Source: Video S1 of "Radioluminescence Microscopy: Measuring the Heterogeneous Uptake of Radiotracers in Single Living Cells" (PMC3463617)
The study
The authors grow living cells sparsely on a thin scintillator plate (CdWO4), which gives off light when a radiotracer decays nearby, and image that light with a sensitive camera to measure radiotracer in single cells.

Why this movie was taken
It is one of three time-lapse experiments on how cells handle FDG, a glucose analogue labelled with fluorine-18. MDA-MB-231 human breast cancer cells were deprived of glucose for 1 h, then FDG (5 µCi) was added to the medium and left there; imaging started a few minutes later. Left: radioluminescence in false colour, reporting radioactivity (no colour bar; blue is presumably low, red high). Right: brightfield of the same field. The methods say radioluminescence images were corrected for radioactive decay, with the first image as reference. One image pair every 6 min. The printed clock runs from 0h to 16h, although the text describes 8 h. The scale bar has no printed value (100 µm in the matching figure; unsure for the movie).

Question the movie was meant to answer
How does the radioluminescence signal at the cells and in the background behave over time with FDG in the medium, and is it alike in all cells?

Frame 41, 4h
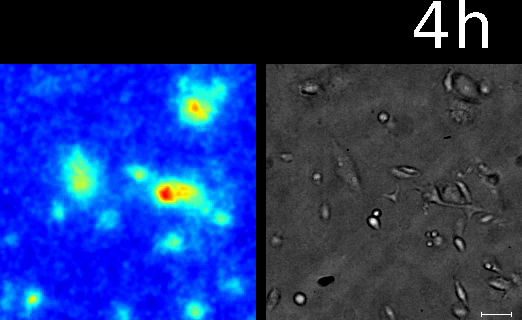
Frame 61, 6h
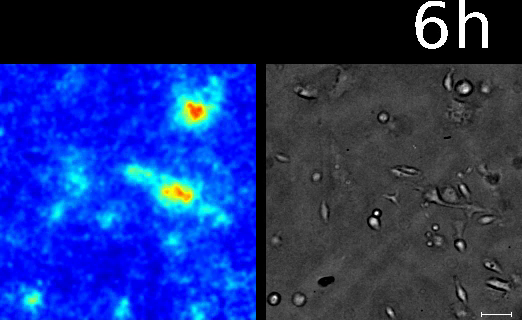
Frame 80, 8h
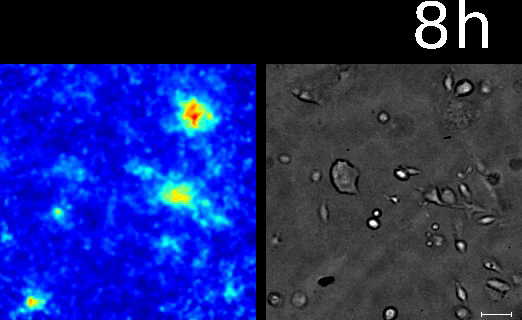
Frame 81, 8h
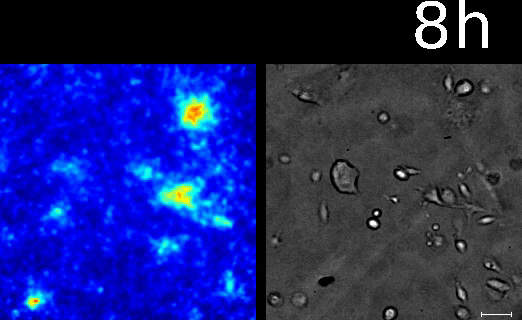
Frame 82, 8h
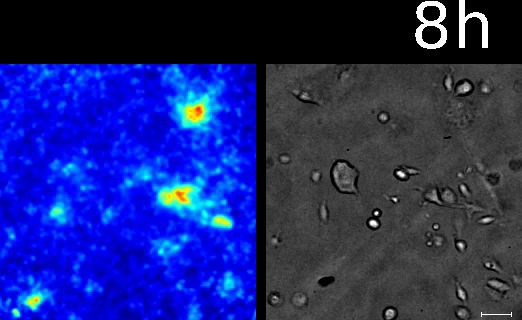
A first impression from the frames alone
Cell loses trapped FDG for hours before it retracts, with tracer still in the medium. Seen: its excess rises to about frame 28, holds, then falls to roughly half by about frame 61 and to a faint patch by frame 73. Brightfield shows the sheet retracting only near frames 73-80. The background does not rise and other cells keep or gain label over the same period. Knowledge: net loss with FDG present means exit exceeds entry plus hexokinase trapping. Inference: falling ATP or hexokinase activity, dephosphorylation or a leak came before the mechanical change, so the tracer curve may be an early warning of collapse. Thinning alone explains it poorly, because compaction did not restore the signal.

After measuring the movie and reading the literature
One cell empties of sugar tracer before retracting
One large flat cancer cell lost more than half of its radioactive sugar label over about four hours before its edge pulled in; in the same movie five other regions that changed shape abruptly had kept 70% or more of theirs, so this looks like a strong case of known tracer loss and is not shown to be a warning of collapse.

The test that would settle the cause, an ATP, hexokinase or membrane reporter, cannot be run here; and as an early warning of collapse the loss was found in only 1 of 6 abrupt events.

What is seen is solid for this one cell. A large, flat MDA-MB-231 cell fills with FDG for about three hours and then empties with tracer still in the medium. Its summed excess peaked near frame 28 (775 units), was 717 at frame 40, 421 at 61 and 281 at 76, and was about zero from frame 91. Smaller and larger discs fell together and blank discs stayed stable. The sheet is flat through frame 76 and its edge first stands out at 77. Loss then speeds up: 38 units over frames 84-95 against 159 expected from the earlier line.

The meaning is less special. Onset at 3.3 h matches the time when the paper says cells in general stop accumulating and decline. Measured with the same disc, its half-life of 2.05-2.29 h lies within that of 8 regions after glucose in Video S2 (1.16-2.59 h) and just beyond the slowest of 12 after withdrawal in Video S3. Weakened entry or trapping plus ordinary export would suffice; that is inference. Three results count against it being wholly ordinary: five regions gained and the central cluster kept 82% over the same hours; its rate is in the upper part of the paper's slow-efflux plot; and my simulation did not reproduce the curve.

Does emptying warn of collapse? Before abrupt rounding, blebbing or retraction the flat cell held 0.45 of its plateau; the other five held 0.70, 0.90, 0.91, 1.00 and 1.36. In three of those five a short decline in the last two hours cannot be excluded, and one has a second, later shape change with less label before it. The upper-left cell fell to 0.58 and rounded gradually from about frame 112, so a generous count is 2 of 7.

Figures 3 and 4 show this experiment and plot the decline without linking it to retraction. Bulk work describes washout through ER dephosphorylation and lower FDG with lower ATP after drugs. My searches found no single-cell report of FDG loss before retraction. Verdict: real, partly in the paper, one strong example of known kinetics, low to moderate interest.

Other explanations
1) Metabolic failure specific to this cell (ATP or hexokinase) leading to collapse, as first proposed: about 28%. For: loss precedes retraction by about 4 h; the upper-left region also lost label (0.58) hours before it rounded gradually. Against: the other 5 of 6 abrupt events kept 0.70, 0.90, 0.91, 1.00 and 1.36 of plateau until the event. Caveat: slopes in the last 2 h for three of those five (-0.09 to -0.13/h) are as steep as the sheet's (-0.12/h) with intervals reaching zero, so a short decline just before the event is not excluded. 2) Membrane leak from the start: about 7%. Slow, hours-long first phase speaks against it; acceleration after retraction suggests barrier loss then (inference; no dye). 3) Geometry, focus, drift or detection: about 5%. Blanks stable and other regions rise in the same frames; rounded S3 cells are bright. Plate distance was not measured; that flattening would not cut integrated light is inference. 4) Spread beyond the box: excluded by radial sums.

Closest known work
Nearest: PMC3463617 (source, opened): same cell, same slow decline after 3 h, explained by dephosphorylation and 2DG competition; left as new is only the depth of loss in one identified cell and its timing against retraction. PMC11245458 (opened, passages): FDG washout from cultured cancer cells slows when G6PT is silenced; bulk, FDG-free medium. PMC3065808 (opened, passages): drug-treated MCF-7 cells have less FDG and less ATP at 72 h, and efflux without glucose-6-phosphatase; bulk. PMC7556867 (opened, passages): single apoptotic HeLa cells lose ATP from caspase-3 activation on, typically within 2 h; no FDG. PMC5819797 (opened, passages): radioluminescence FDG kinetics in other cells; no collapse in the passages returned. Seen in search only, not opened: PMC8467898, PMC7340323, PMC6650402.

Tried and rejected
Spread beyond the box; field-wide scale or offset (blank discs; gainers; the sheet/gainer ratio 1.48 to 0.42 in a check uses regions picked partly for gain and exaggerates contrast); colour saturation; repeated radioluminescence frames; loss as a general forerunner. Corrected on rechecking: my first draft said the sheet lost label more slowly than S2 and S3 cells; with a matched disc it is within the S2 range. It also said the upper-left cell never collapsed; it rounds gradually about frames 112-130. The doublet cell has a second shape change near frames 83-84, before which it held 0.57 [0.34-0.81] or 0.87 [0.66-1.05] depending on the frame chosen. Event frames were set by eye with change scores, and small boxes share light with neighbours.

